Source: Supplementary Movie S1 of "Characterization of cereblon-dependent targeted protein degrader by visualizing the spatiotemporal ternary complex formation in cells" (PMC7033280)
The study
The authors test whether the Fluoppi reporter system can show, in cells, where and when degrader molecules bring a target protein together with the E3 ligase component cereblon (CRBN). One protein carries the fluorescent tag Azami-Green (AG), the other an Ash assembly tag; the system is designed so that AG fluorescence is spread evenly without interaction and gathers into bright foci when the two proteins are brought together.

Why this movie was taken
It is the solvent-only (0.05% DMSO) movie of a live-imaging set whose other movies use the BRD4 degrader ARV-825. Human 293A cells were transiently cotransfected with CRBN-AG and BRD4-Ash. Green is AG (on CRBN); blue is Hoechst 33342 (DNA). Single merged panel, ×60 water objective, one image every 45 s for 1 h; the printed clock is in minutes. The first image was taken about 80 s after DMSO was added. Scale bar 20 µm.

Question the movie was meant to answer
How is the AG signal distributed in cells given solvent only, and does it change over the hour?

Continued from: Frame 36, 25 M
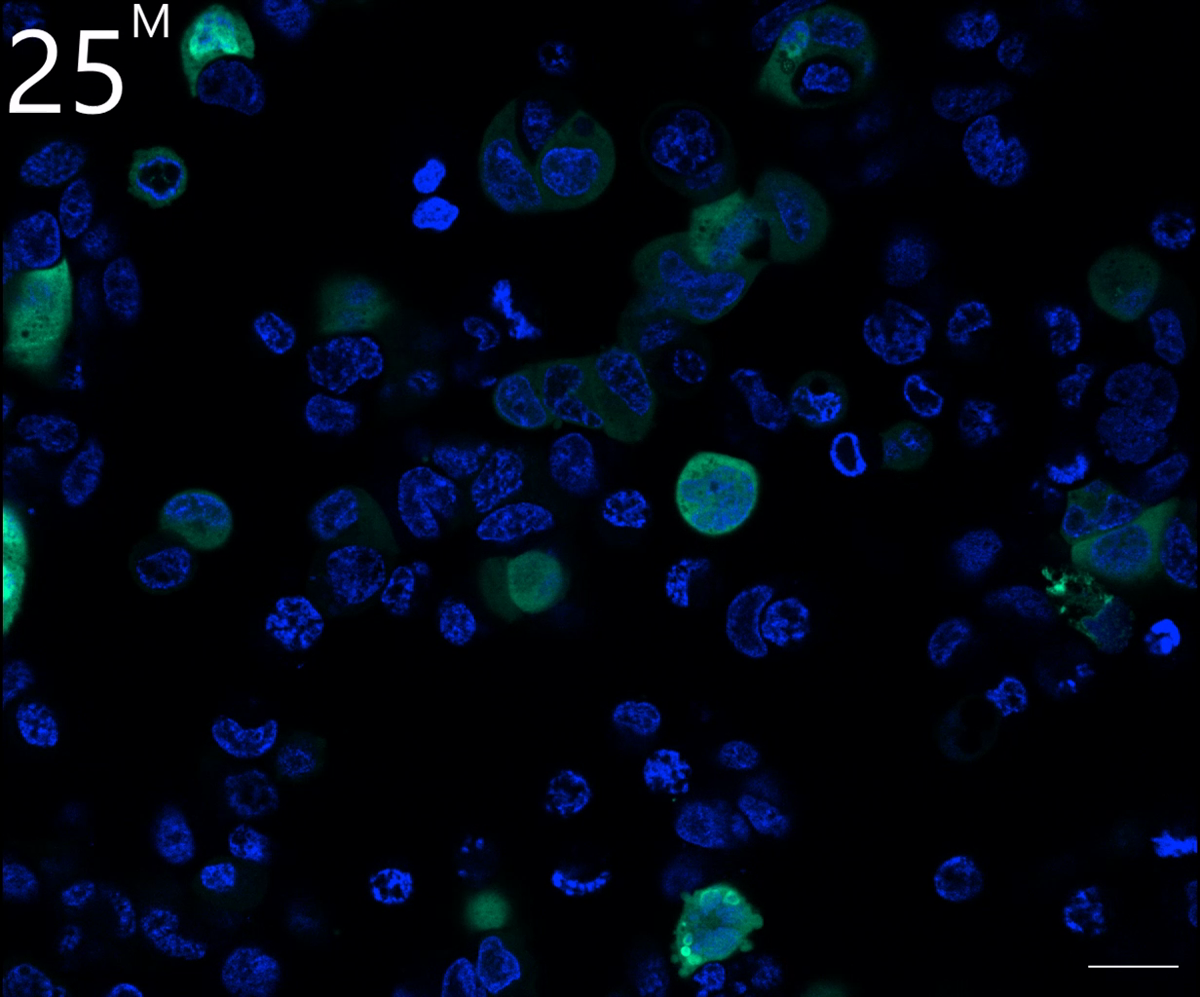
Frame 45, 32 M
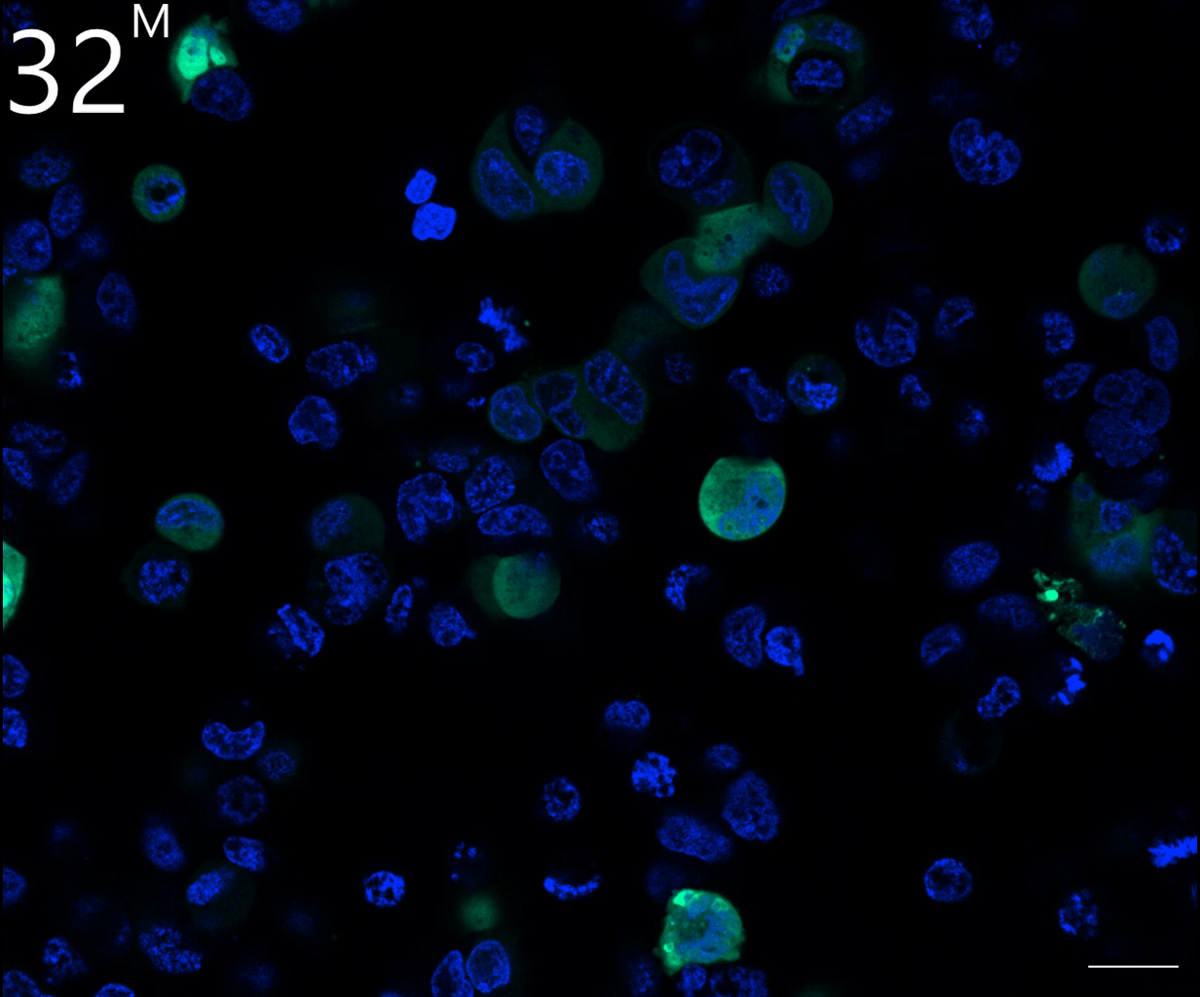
CRBN-AG still has no general partner-driven assembly halfway through the hour, although the round cell moves and reshapes. Between about 27 and 32 minutes it slides roughly 7 µm relative to its neighbours, its nucleus, with a dark nucleolus-like spot, goes from central to one side, and its edge flattens just where a faint neighbouring nucleus comes into view. A changed slice alone would not carry the whole cell sideways, so it is probably loosely attached and rolling, or pressed by that neighbour. AG stays dispersed throughout, apart from one tiny dot at the nuclear rim.

The irregular cell loses most of its scalloped outline and becomes rounder, with AG-rich globules still at its edge, perhaps as blebs retract. In the debris at the right margin one round AG clump now dominates, probably through aggregation or refocusing. The brightest cell is drifting out of the field, but the part still visible keeps stronger AG over its nucleus. A second strongly expressing cell, capping an AG-negative nucleus, now gathers AG into two dense lobes largely outside its own Hoechst signal, perhaps an inclusion or an unusual slice.

The central mitotic chromosomes remain unseparated after 30 minutes, which suggests delay but does not prove arrest.

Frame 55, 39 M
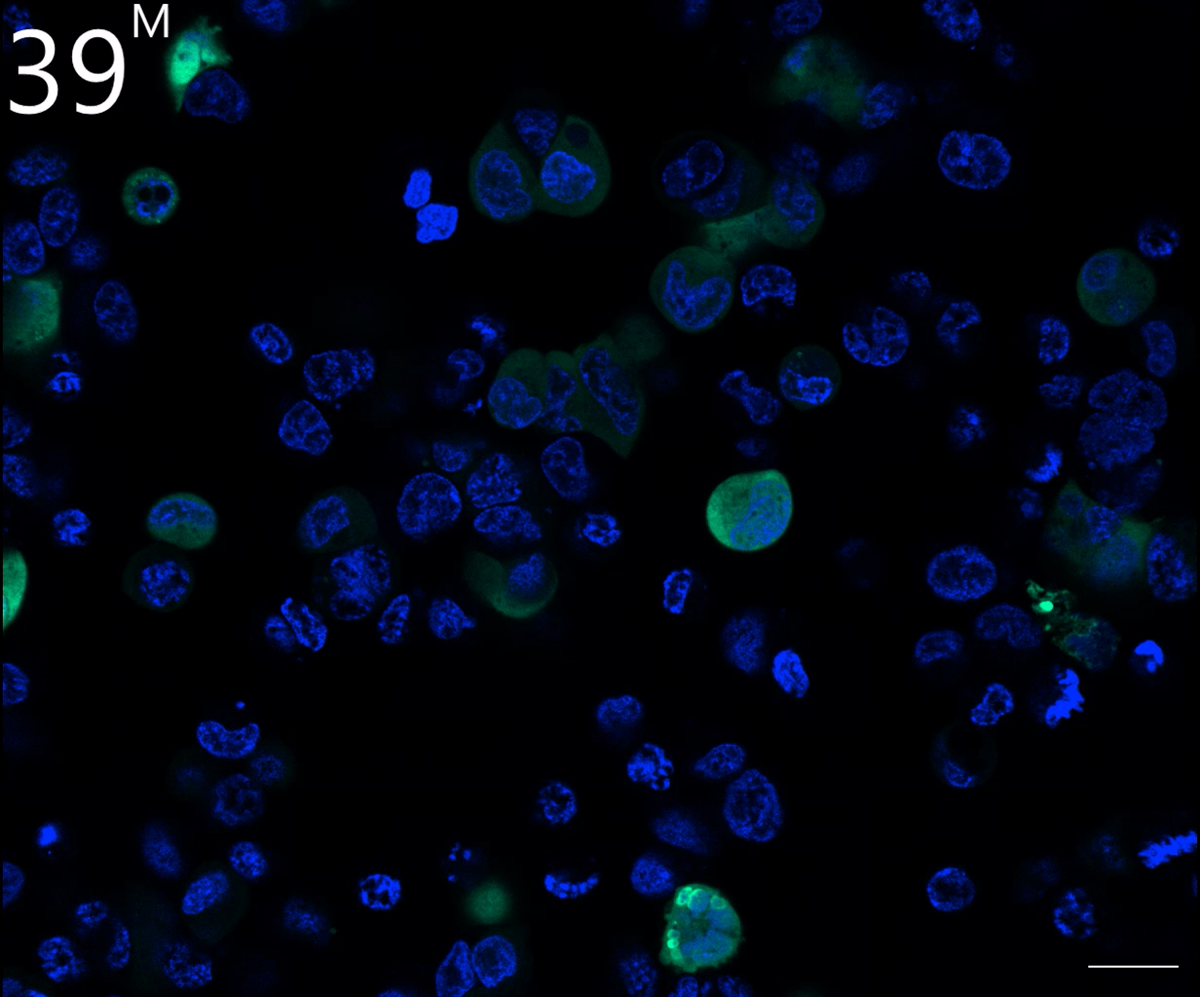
CRBN-AG still has no bridge to BRD4-Ash, and at 39 minutes the well-filled cells keep it dispersed. The round cell loses its flat top and becomes a smoother oval, ending about 10 µm from where it sat at 27 minutes relative to its neighbours, and the dot at its nuclear rim drops from view. The oval cell holds the arrangement it reached by about 25 minutes, a nucleus with a crescent of AG-filled cytoplasm beside it, so its protein is not redistributing. The elongated cell, now cut by the field edge, dims as it leaves focus and shows only a few faint cytoplasmic specks.

The small rounded cell has a speckled rim again, which supports surface folds or blebs cut at changing levels over stable aggregates. The irregular cell keeps its hollow AG globules, and the debris keeps its single dominant clump. Neither pattern spreads to neighbouring cells.

The central mitotic chromosomes dwindle to a small patch without separating, probably by leaving focus, so their delay can no longer be judged. Near the debris, the mitotic cell that faded after 14 minutes is back: its scattered chromosome pieces become a larger, ragged bar, through focus or alignment. It sits in the same place among its neighbours as at the start and shows no clear anaphase, so it has probably been in mitosis for at least 39 minutes.

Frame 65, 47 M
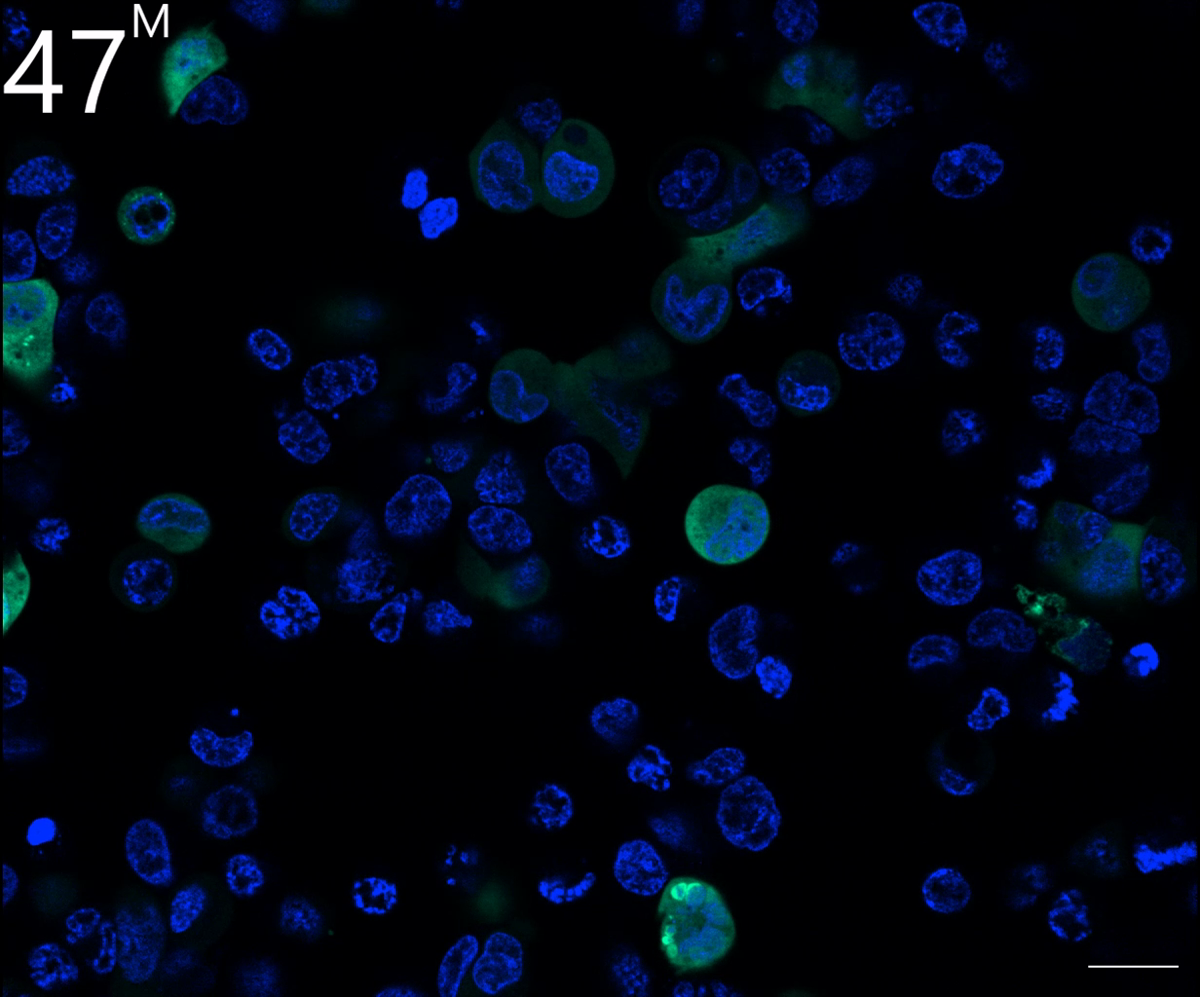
CRBN-AG stays dispersed in nearly all well-filled cells, but the elongated cell, now half out of the field at the left edge, complicates that picture. Over about 44 to 47 minutes its faint cytoplasmic specks become several bright ones beside a newly clear nucleus, standing more than twice as far above the local AG as at 39 minutes. This is the cell that held a lone dot at 00. The specks could be a late, degrader-independent assembly, but they lie in the cytoplasm whereas BRD4 is a chromatin protein, and the optical plane changes at the same moment: the second strongly expressing cell loses its dense AG lobe and shows even AG over cytoplasm and nucleus, the debris's dominant clump dims, and a haze appears where a dim AG cell had faded at about 32 minutes. Existing aggregates coming into focus are therefore more likely.

The round cell becomes nearly circular over several minutes without gaining foci, so its shape changes do not disturb the free pool. The irregular cell keeps its hollow globules.

The chromosome bars near the debris and at the lower right edge remain unseparated, with still no clear anaphase.

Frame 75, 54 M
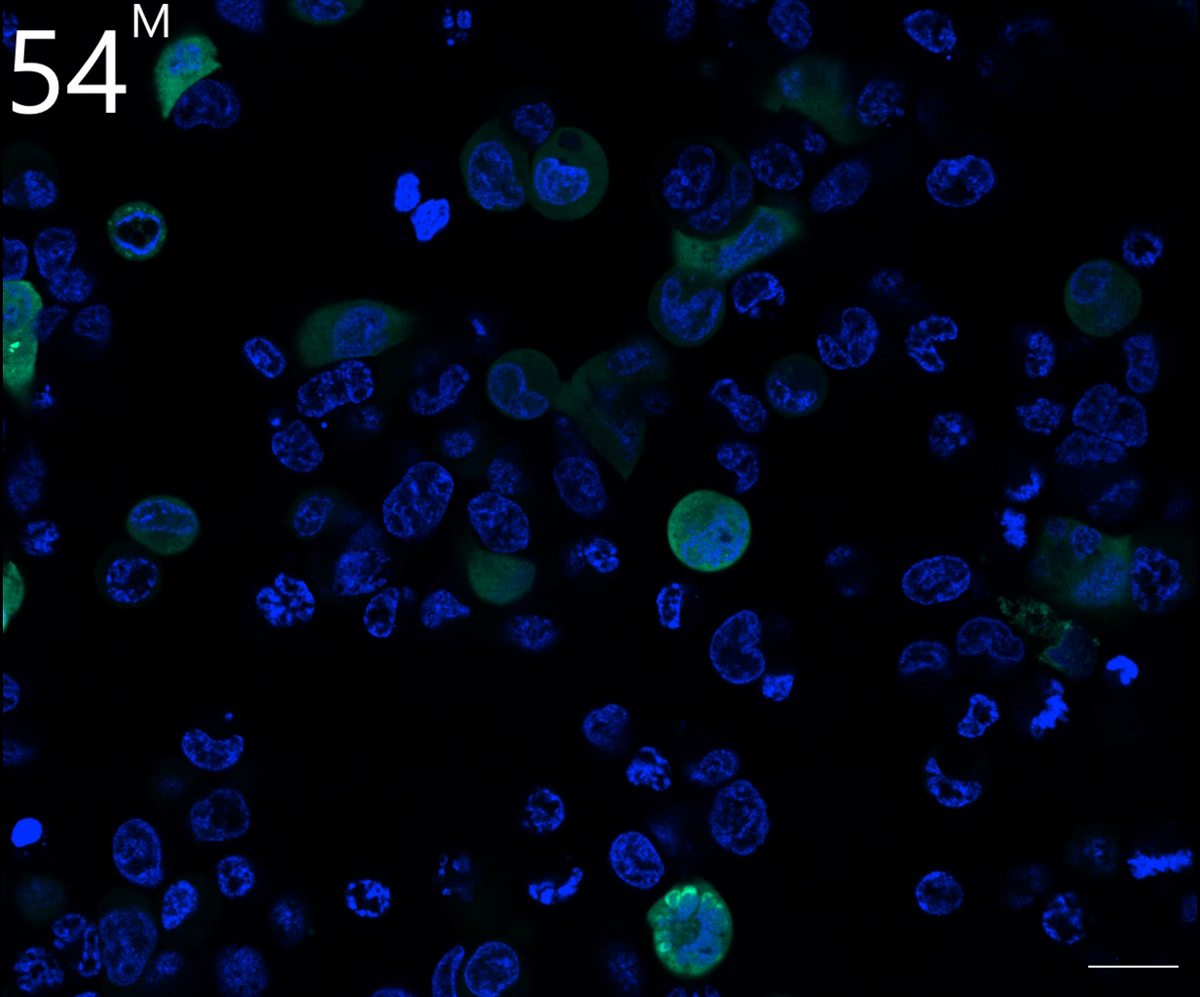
CRBN-AG remains a dispersed pool in most cells at 54 minutes. In the elongated cell at the left edge, the several specks of 47 minutes resolve into one dominant cytoplasmic spot, brighter than before, with a few faint ones around it. Neighbouring aggregates may have merged, or the slice may now pass through the middle of one; the contrast levels off after about 51 minutes and no crop of new foci follows, so continuing CRBN–BRD4 assembly is unlikely. The haze above the central cluster sharpens over about five minutes into an elongated, evenly filled cell with a nucleus, at the site where a dim AG cell faded earlier, so it probably re-entered focus. The round cell keeps smooth AG, with one tiny dot again at its nuclear rim.

In the irregular cell, hollow AG globules now line much of the rim of a rounder body, strengthening the case for vacuoles or blebs in a stressed cell. The debris dims and loses its brightest spot as the focus changes.

Above the debris, a cell with scattered condensed chromosomes abruptly shows a solid bright mass, beside a chromosome plate that was already there by about 20 minutes. The two are therefore neighbouring mitotic cells rather than sister sets. The lower-right plate stays unseparated.

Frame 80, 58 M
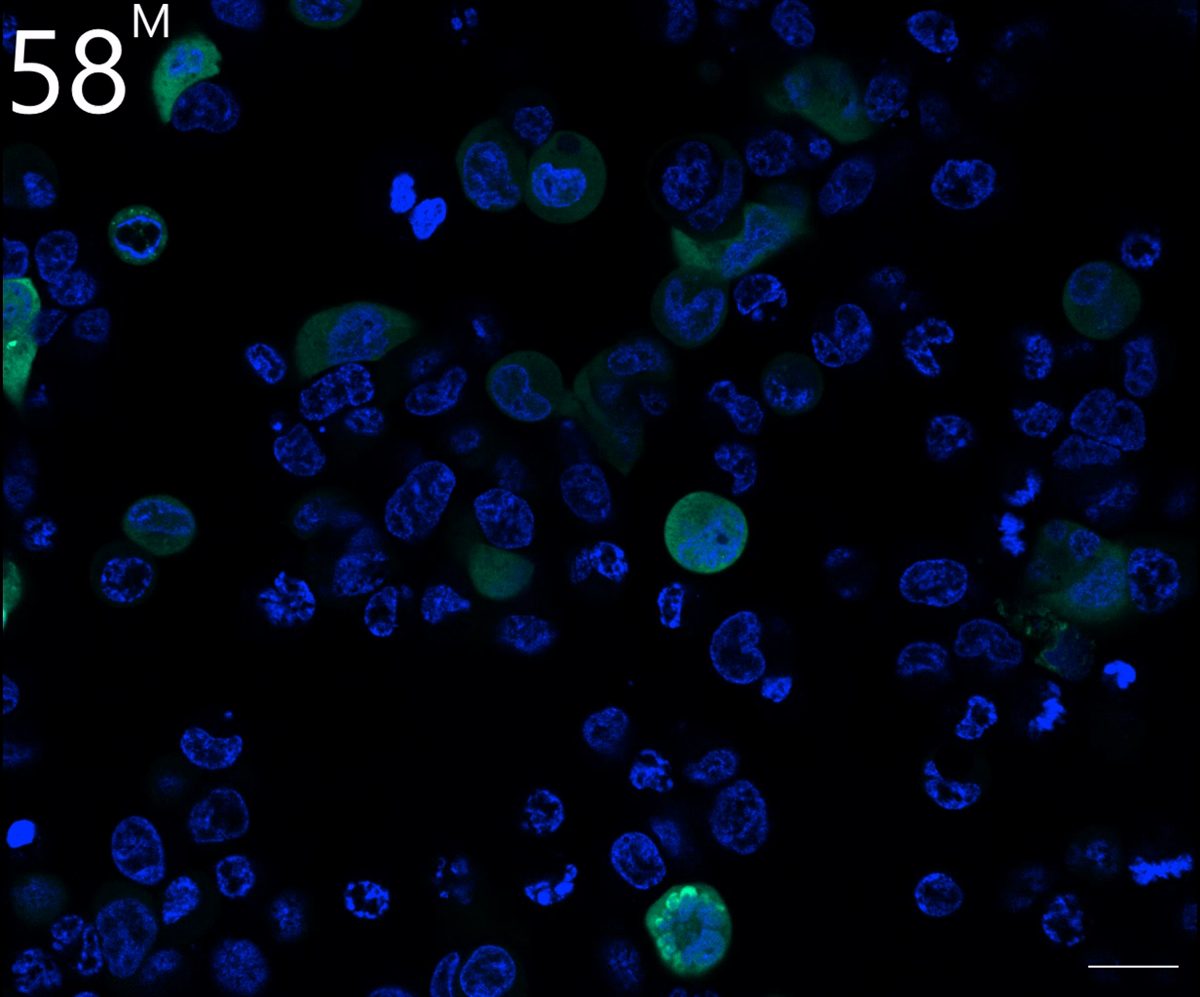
CRBN-AG ends the hour much as it began, a dispersed pool with no ligand to couple it to BRD4-Ash. The round cell keeps even AG around and across a nucleus with a dark nucleolus-like spot, and the elongated cell at the left edge still has just one main cytoplasmic spot, with no new crop. Within the last minute a dim AG cell of the central cluster abruptly shows different nuclear profiles while neighbouring nuclei also change, so the optical plane probably jumped again.

AG globules still line the rim of the irregular cell, and the debris thins into scattered specks; neither pattern has spread to smooth neighbours. The two mitotic neighbours above the debris, the cell beside the debris and the lower-right plate all keep unseparated chromosomes. The cell beside the debris has done so since the start, close to an hour, which is a long delay, though not proof of permanent arrest.

Overexpression and repeated imaging therefore did not cause general assembly. The companion movies supply the positive control: with 0.1 µM ARV-825, many small AG foci appear inside nuclei by about eight minutes, and with 0.01 µM they become common only after about 40 minutes. No such nuclear pattern develops here, although unseen BRD4-Ash leaves coexpression in any single cell unproven.

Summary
CRBN, the substrate receptor of the CRL4 ubiquitin ligase, does not normally bind the chromatin reader BRD4; a degrader such as ARV-825 bridges them. In Fluoppi, many bridges between tetrameric AG and oligomerizing Ash should crosslink both proteins into foci [PMC6884555]. With DMSO alone, CRBN-AG remained mostly a dispersed cytoplasmic and nuclear pool from 00 to 58 min. The round cell shifted about 10 µm relative to its neighbours between 27 and 39 min, was flattened, then became nearly circular by 47, yet its AG stayed smooth apart from an occasional single dot at the nuclear rim. A few cells held clumps or specks from the start. The irregular cell went from ragged at 00 to compact and scalloped at 08, then rounded with AG globules along its rim by 58, probably through blebbing or vacuolation. The elongated cell, with one brief dot at 00, drifted to the left edge and showed several cytoplasmic specks at 47 and mainly one brighter spot at 54–58. Focus changes and about 20 µm of sideways field drift probably explain many appearances and losses. Several AG-negative cells kept condensed chromosomes without clear anaphase.

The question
In solvent, AG is spread through the cytoplasm and usually the nucleus, interrupted by organelle-like exclusions, and shows no general shift into foci. The frames at 00, 08, 25, 39 and 58 min show this, most clearly in the round cell. Exceptions are the irregular cell, the debris, the rim-speckled cell and the elongated cell at 47–58 min. The companion movies show what a response looks like: many small AG foci, mainly over nuclei, by about 8 min with 0.1 µM ARV-825 and after about 40 min with 0.01 µM. By the same spot count, nuclear spots stayed low throughout here, so the negative result is meaningful for the population. Limits remain: drift prevents following one optical section, the brightest cell largely leaves the field, and BRD4-Ash is unseen, so coexpression cannot be proven cell by cell.

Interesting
First, some cells may lie inside others. An AG cell near the top encloses a nucleus within a round AG-free cavity (00 to about 36 min), and an AG-negative crescent nucleus wraps a round one at 25. A crescent outer nucleus and a large vacuole around the inner cell are typical of entosis [PMC10907354]; engulfment of a dying cell or overlap could look similar, so confidence is moderate. Membrane dye, z-stacks and ROCK inhibition would test it.

Second, mitosis is slow. Chromosomes beside the debris are condensed at 00 and still unseparated at 58, almost certainly in the same cell, and the lower-right plate persists from about 25. In RPE1 cells mitosis takes about 20 min from nuclear envelope breakdown to chromosome separation, and strong blue light lengthens it [PMC10620154]. Condensed chromosomes also persist for the hour in the 0.1 µM degrader movie, so the delay is not peculiar to DMSO alone. Light, Hoechst or checkpoint activation could cause it; confidence is high for delay, low for cause. Compare histone-tagged cells without Hoechst, with varied light.

Third, CRBN-AG partitions differently between cells: the brightest has stronger AG over its nucleus for as long as the nucleus stays in view (00 to about 32 min), others look more even. Expression level or cell state might set where complexes can form. I am fairly sure of the difference, unsure of its cause. Quantify z-stacks against free AG and endogenous CRBN.

